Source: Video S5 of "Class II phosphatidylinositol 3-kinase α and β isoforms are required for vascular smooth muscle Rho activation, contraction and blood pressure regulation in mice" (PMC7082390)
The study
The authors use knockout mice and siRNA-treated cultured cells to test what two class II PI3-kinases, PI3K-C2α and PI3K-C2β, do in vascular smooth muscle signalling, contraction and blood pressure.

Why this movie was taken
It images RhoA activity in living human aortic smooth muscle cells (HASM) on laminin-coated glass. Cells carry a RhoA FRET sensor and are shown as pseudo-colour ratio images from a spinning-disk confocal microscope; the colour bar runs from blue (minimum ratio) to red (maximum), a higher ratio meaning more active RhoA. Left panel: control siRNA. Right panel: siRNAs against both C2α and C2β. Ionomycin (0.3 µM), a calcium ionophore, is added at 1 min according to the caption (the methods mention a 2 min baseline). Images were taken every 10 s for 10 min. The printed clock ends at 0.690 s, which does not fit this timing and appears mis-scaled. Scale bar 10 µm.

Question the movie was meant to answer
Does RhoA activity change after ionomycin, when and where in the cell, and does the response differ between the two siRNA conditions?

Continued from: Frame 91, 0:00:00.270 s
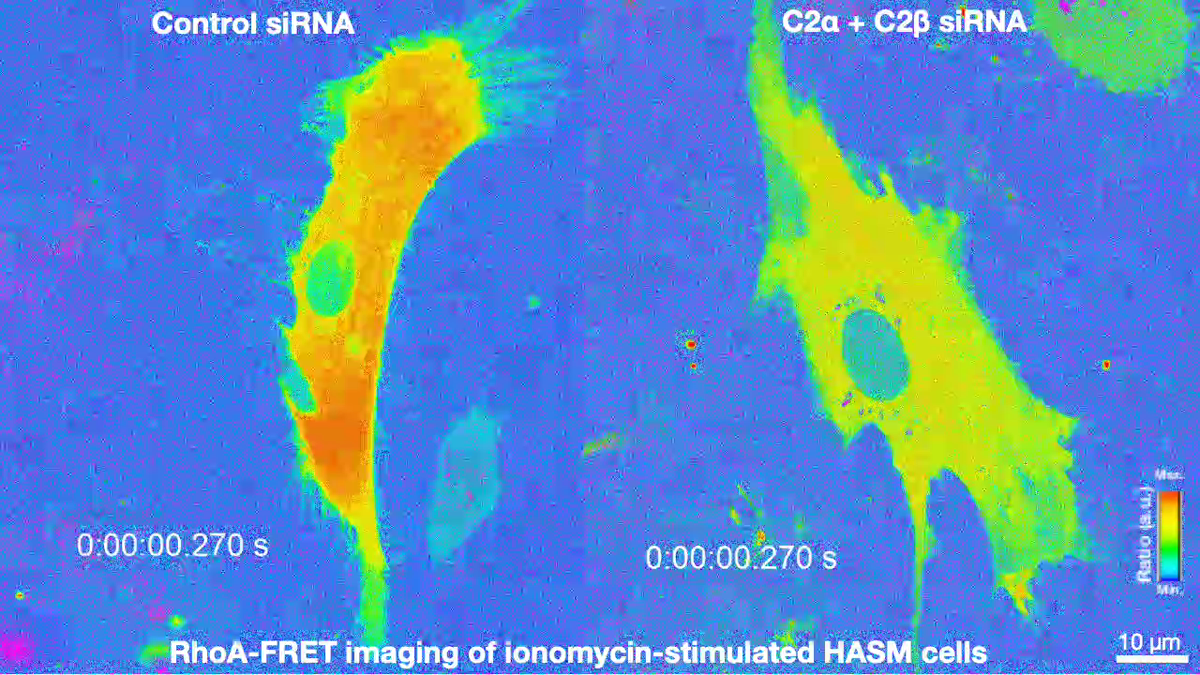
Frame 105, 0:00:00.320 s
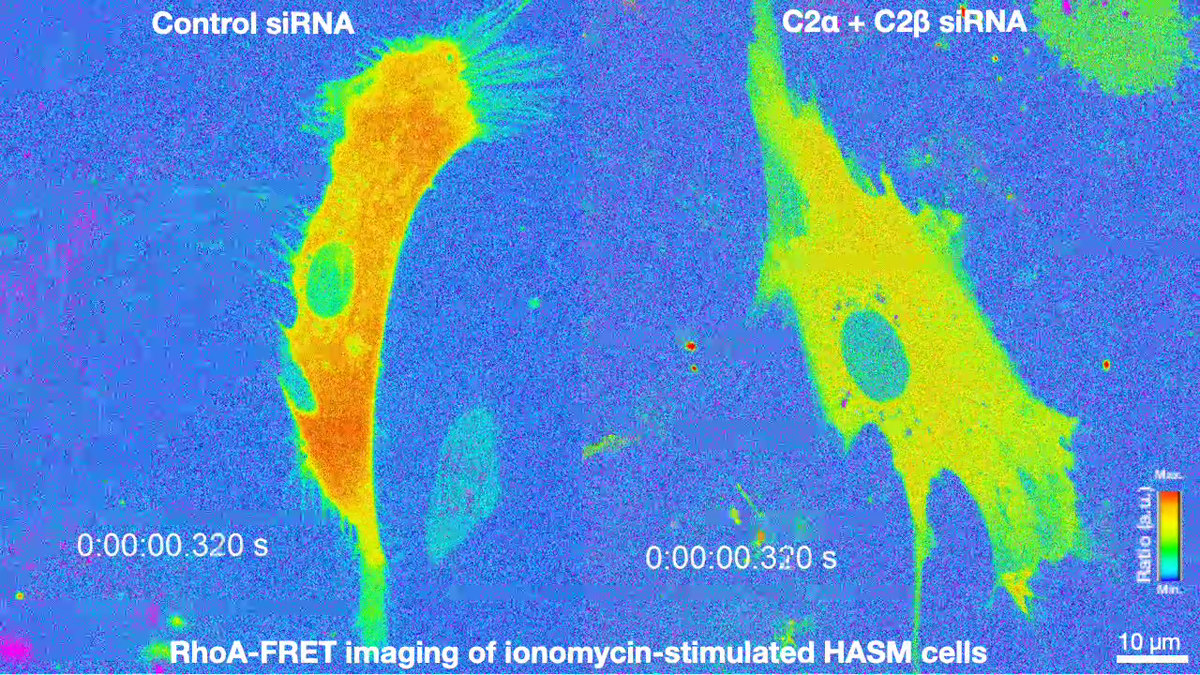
The control cell is contracting further about 200 s after ionomycin, on the 10 s scaling, while its RhoA activity holds on a raised plateau. The margin of the broad end draws in gradually by roughly another micrometre, lengthening the exposed shafts of fibres whose outer tips stay put. This makes retraction fibres the better reading there: myosin is probably pulling the cortex back while distal adhesions to laminin still hold. The flank of the body near the tail may also be narrowing slightly.

The ratio stays high in the broad end and the body near the tail, with no gain beyond flicker, so GTP loading and hydrolysis are probably near balance. Contraction continuing without a further RhoA rise fits sustained Rho-kinase restraint of myosin phosphatase, although calcium-driven light-chain kinase could also maintain it. The finer side processes reappear with a compression refresh and are not new protrusions.

The knockdown cell keeps its outline and intermediate ratio, with still no late response.

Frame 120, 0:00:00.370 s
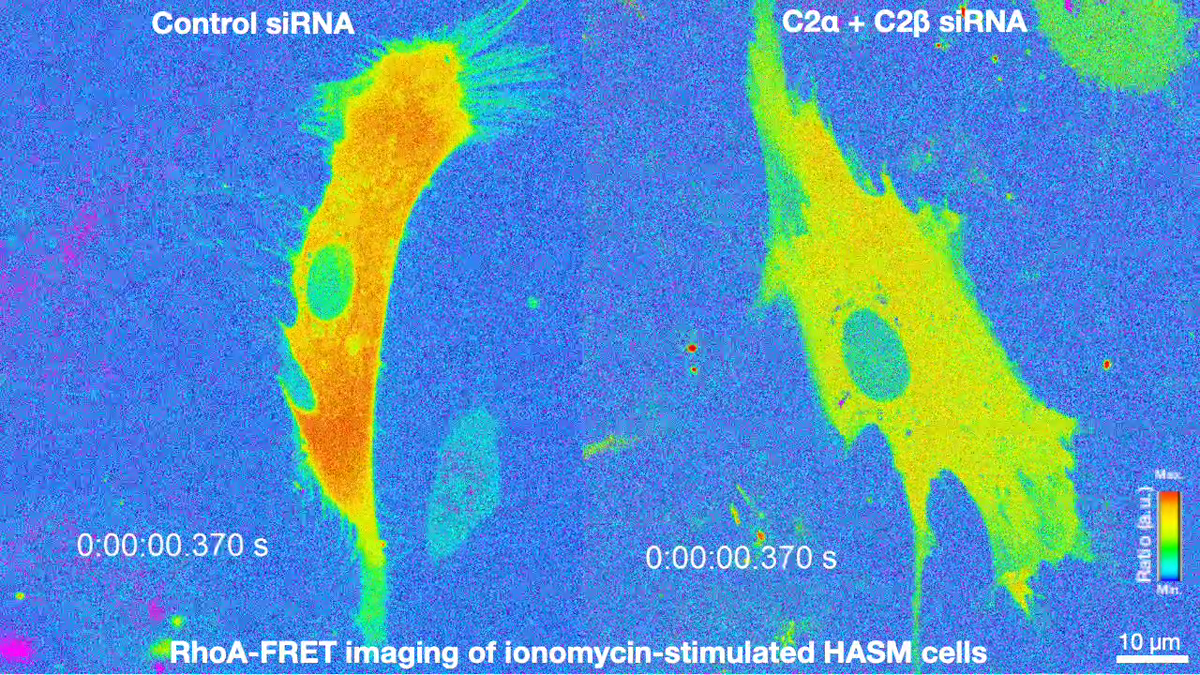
The control cell keeps contracting about 250 s after ionomycin, on the 10 s scaling, with RhoA activity still raised. The broad-end margin on the fibre-bearing side draws in by roughly another micrometre, and the adjoining concave flank appears slightly narrower. The fibre tips still hold their places, so adhesions at the tips are resisting a cortex that myosin is probably pulling inward. The pull is slow and local: the nucleus and tail barely move, and the cell shortens little overall.

The ratio remains highest in the broad end and the body near the tail. The high-activity zone there looks slightly fuller, but that is close to flicker and partly a texture change, so a plateau remains the safer reading. GTP loading must still be offsetting hydrolysis, which would let Rho-kinase keep restraining myosin phosphatase.

The knockdown cell keeps its outline. A faint warming in its upper cytoplasm is too small, and too tied to image texture, to count as a late RhoA response.

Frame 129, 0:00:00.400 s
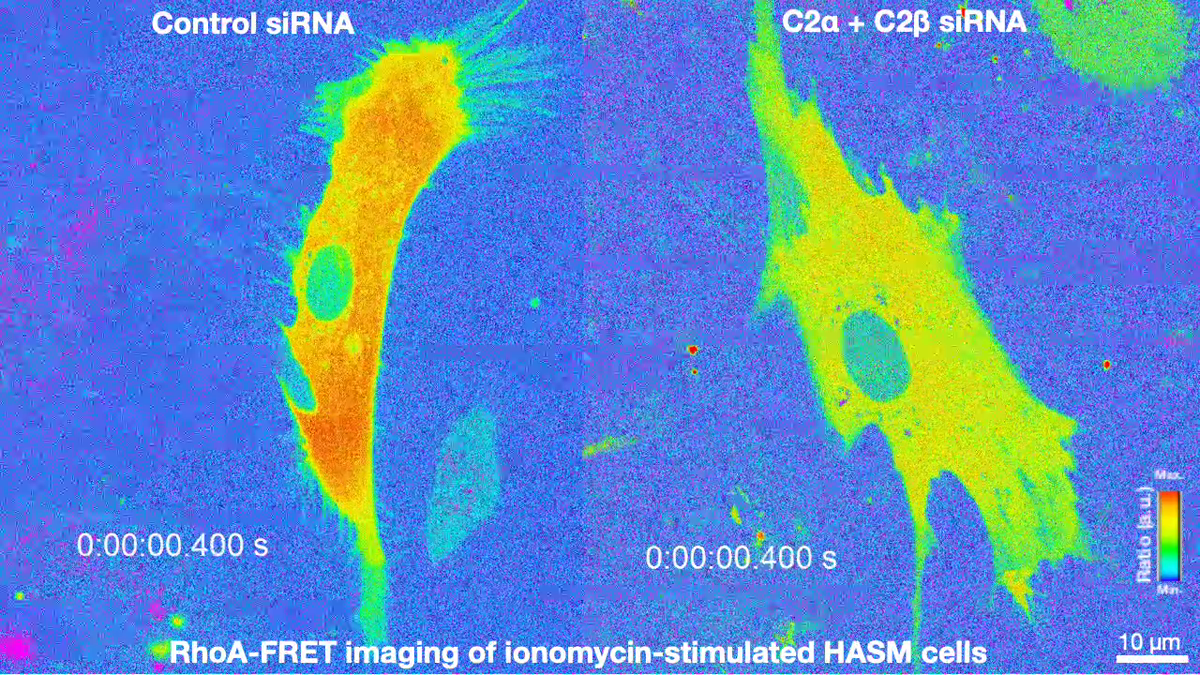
The control cell keeps RhoA activity on its raised plateau about 280 s after ionomycin, on the 10 s scaling, while contraction creeps on. The ratio stays highest in the broad end and the body near the tail, with no change beyond flicker, so GTP loading probably still balances hydrolysis. The fibre-bearing margin of the broad end draws in slightly more, by under a micrometre, while the outer fibre tips hold. Myosin is probably still pulling the cortex against firm distal adhesions, and Rho-kinase restraint of myosin phosphatase could help sustain that tension. The nucleus hardly moves. The finer side processes look fainter, partly through compression in the last image, so their withdrawal is not yet clear.

The knockdown cell keeps its outline and holds level over this interval. Its cytoplasm now sits somewhat above its pre-ionomycin level, but it has climbed slowly and evenly since before the ionophore was added, so drift explains it as well as RhoA activation does. It shows no step like the control's, which favours a blunted response without excluding a slow one.

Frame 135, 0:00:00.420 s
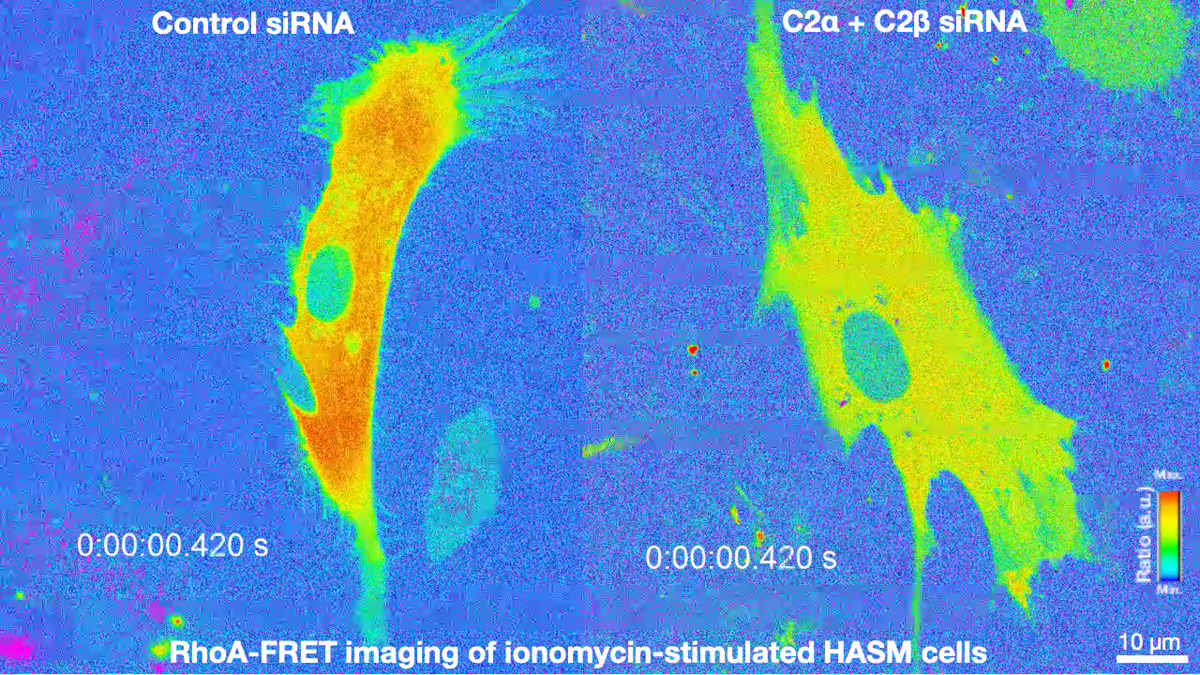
The control cell holds its raised RhoA activity about 300 s after ionomycin, on the 10 s scaling, and keeps contracting slowly. The ratio is still highest in the body near the tail and in the broad end. Its slightly more blended look around the middle of the cell arrives with a compression refresh, so it is not evidence that active RhoA is spreading. A plateau this long suggests that GTP loading is being renewed against hydrolysis.

The broad-end margin draws in by about 0.4 µm in 20 s, the same slow pace as in the preceding minutes, while its fibre tips hold. Myosin is therefore still winning slightly against adhesion to laminin. The tail's ratio drops further while the body's does not. Local loss of active RhoA, or weak signal from a thin tail, could explain this.

The knockdown cell keeps its shape and dips slightly in ratio, so the difference between the two cells persists.

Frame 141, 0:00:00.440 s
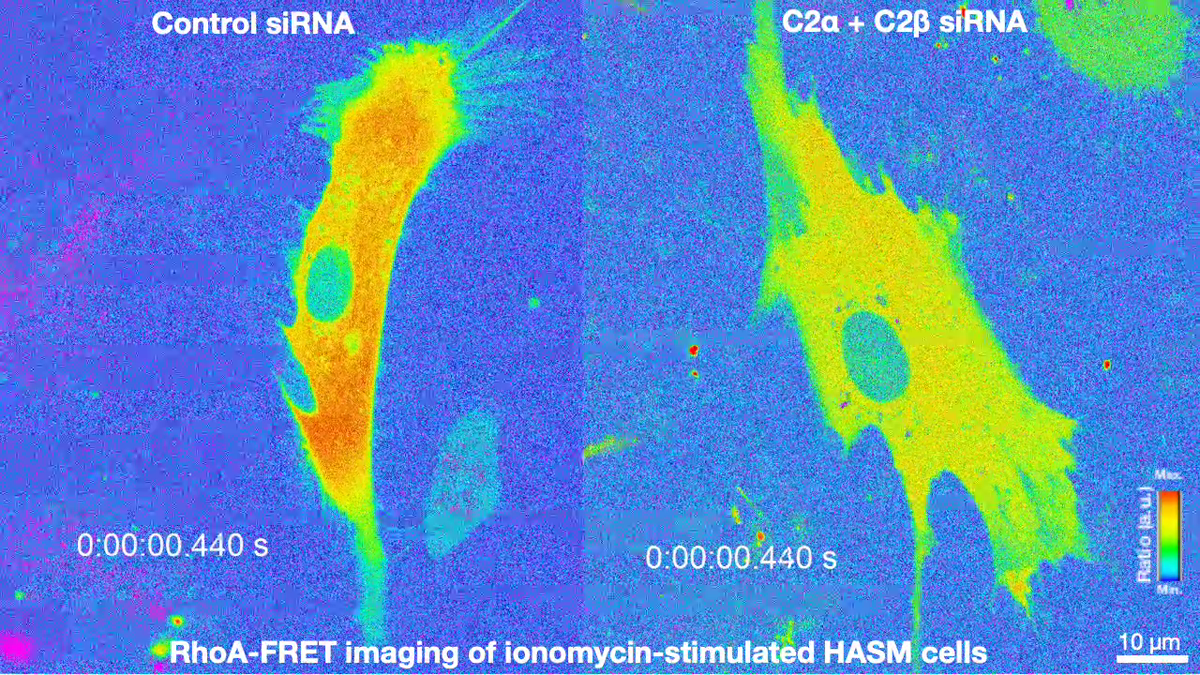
The control cell keeps RhoA active close to its plateau about 320 s after ionomycin, on the 10 s scaling. The ratio remains highest in the body near the tail and in the broad end, with the nucleus still low. The cell-free background around the control cell shifts at clock 0.430 s without a matching step in the most active cytoplasm, so the plateau is unlikely to be just a background effect. GTP loading is probably still being renewed nearly as fast as RhoA hydrolyses it.

Contraction continues rather than pausing: the broad-end margin draws in by about another 0.4 µm in 20 s while its main fibres stay anchored. The fine side processes beside the nucleus are now nearly gone even in a grainy image, so they have probably withdrawn, detached or thinned below detection. That would suit a cortex under tension with its weakest attachments giving way, although lost contrast in such thin fibres cannot be excluded.

The knockdown cell keeps its even, intermediate ratio and its outline, with no abrupt RhoA response.

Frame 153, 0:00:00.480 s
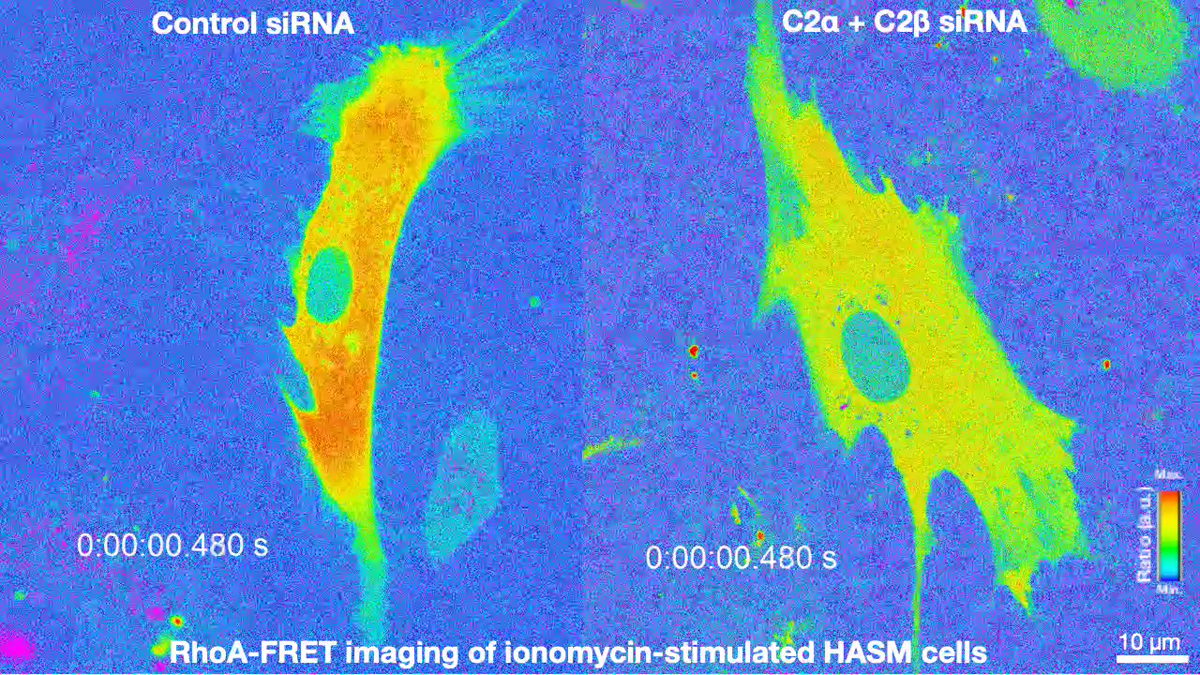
The control cell still keeps RhoA active about 360 s after ionomycin, on the 10 s scaling, and contraction continues. The ratio stays highest in the body near the tail and in the broad end, but the broad end eases very slightly over the interval, already before the compression smoothing of the last image. GTP hydrolysis may be starting to gain on GTP loading, or the retreating, low-ratio rim may be dimming its surroundings. The change is still small.

The fibre-bearing margin draws in by nearly a micrometre in 40 s, so the slow retreat has not stopped. The tail also looks thinner, and its low ratio does not recover. Myosin is probably still pulling the cortex in against adhesions to laminin.

The knockdown cell keeps its outline. Its ratio is flat to very slightly higher even as the cell-free background around it shifts late in the interval, so it shows no step like the control's. That supports a blunted response in this cell, over a slow upward drift.

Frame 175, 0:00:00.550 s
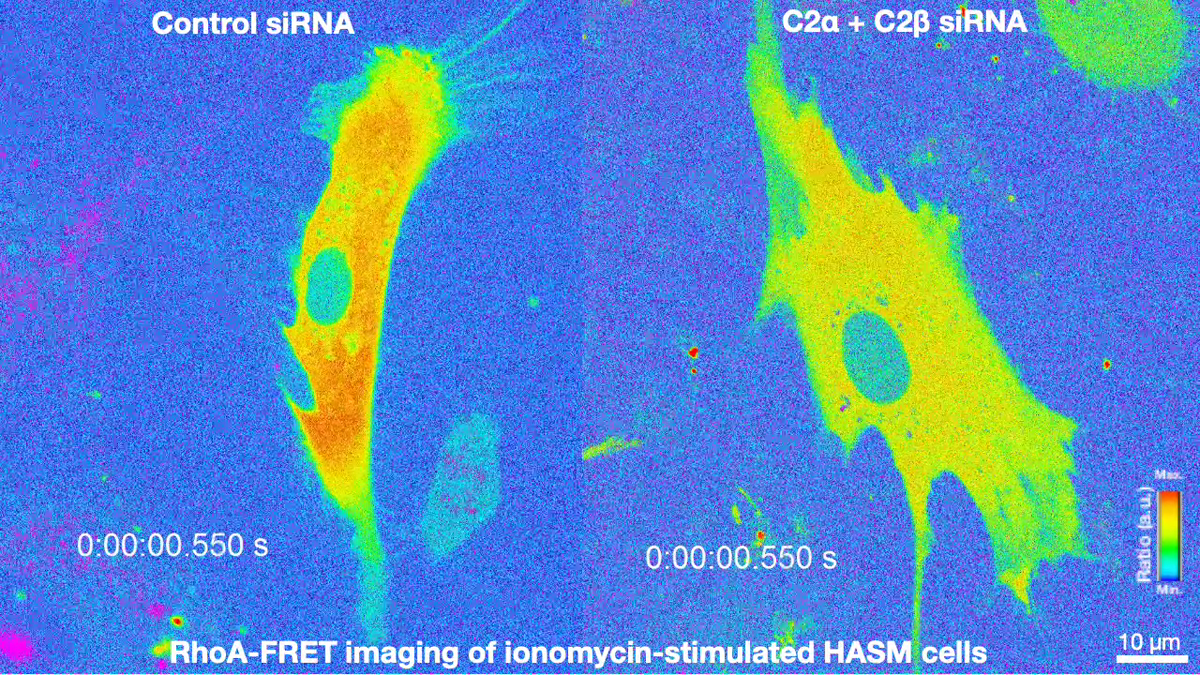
The control cell is still contracting slowly about 430 s after ionomycin, on the 10 s scaling, while its RhoA activity eases from the plateau. The fibre-bearing margin of the broad end sits roughly a micrometre further in, and the fibres beyond it keep their reach with more of their shafts exposed. The tail narrows too. Myosin is probably still pulling the cortex against distal adhesions that yield little, so the nucleus hardly moves.

The ratio remains highest in the body near the tail and in the broad end, but both are slightly lower than at the start of the interval, the broad end more so, and its low-ratio rim is wider. GTP hydrolysis may now slightly exceed loading, or the rim may be thinning or leaving focus. Contraction continuing as the signal eases suggests that earlier Rho-kinase restraint of myosin phosphatase, or calcium-driven light-chain kinase, still maintains tension.

The knockdown cell keeps its jagged outline. Its ratio edges up only in line with its earlier drift, and it does not visibly contract.

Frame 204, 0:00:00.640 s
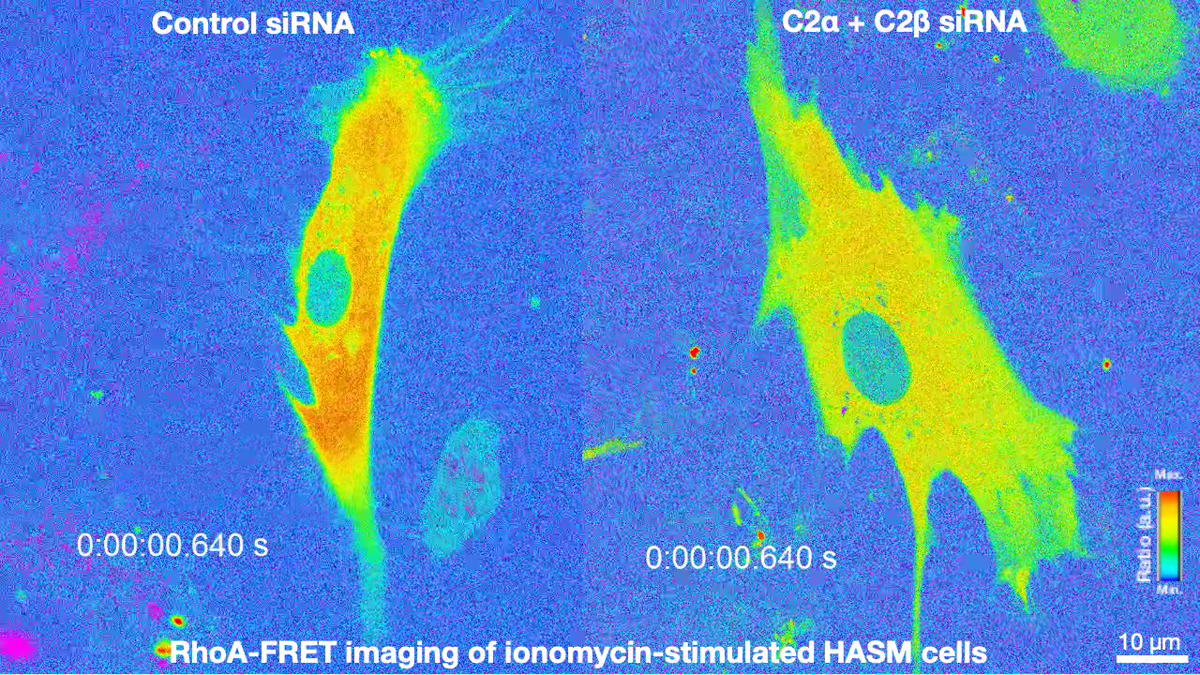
The control cell's RhoA activity is receding gently about 520 s after ionomycin on the 10 s scaling, while contraction continues at a slow creep. The ratio stays highest in the body near the tail and in the broad end, but the broad end is now back at about its first-image level, and the nucleus remains low. GTP hydrolysis has probably overtaken loading slightly, although thinning or focus at the retreating end could also lower the ratio.

The fibre-bearing margin of the broad end draws in by roughly another micrometre, narrowing that end, while the fibres beyond it still reach outward. The other end narrows as well, where the body tapers into an increasingly thin tail. Myosin is probably still working against adhesions that yield little, and a pace close to the pre-ionomycin creep suggests that the extra pull has faded.

The knockdown cell keeps its outline, and its cytoplasm climbs a little further, as it has slowly since before ionomycin. This pair supports C2α and C2β helping couple calcium to an early RhoA rise and faster contraction, but more cells must be quantified and drift corrected, and neither cell's calcium is measured here.

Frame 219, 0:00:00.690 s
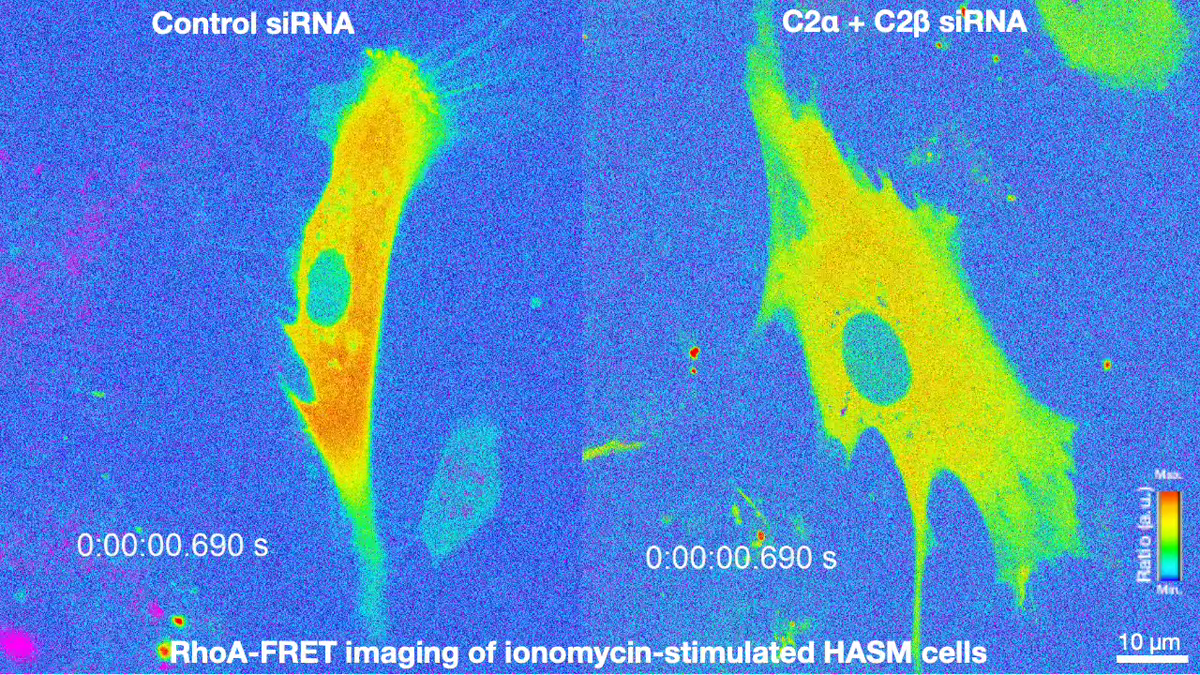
The control cell ends the recording with its RhoA signal back near the starting level, about 570 s after ionomycin on the 10 s scaling, and still creeping inward. The ratio stays highest in the body near the tail and in the broad end, but the broad end is slightly lower again, so the earlier gain there has largely subsided. Its grainier look comes with compression, which alone does not explain a fall that extends over many images. GTP hydrolysis may have overtaken loading, or thinning at that end may be lowering the ratio.

The fibre-bearing margin draws in by a further half a micrometre or so and the taper into the tail narrows, so myosin tension has not collapsed and the cell does not re-spread.

The knockdown cell keeps its jagged outline. Its cytoplasm is modestly higher than at any earlier time, at the end of a slow climb that began before ionomycin, so this is not clearly a late response.

In this pair, then, calcium entry was followed by a modest RhoA rise lasting minutes and a burst of faster contraction only in the control cell. That is consistent with C2α and C2β coupling calcium to RhoA. The control cell also started higher, and the link rests on replicate cells and calcium controls.

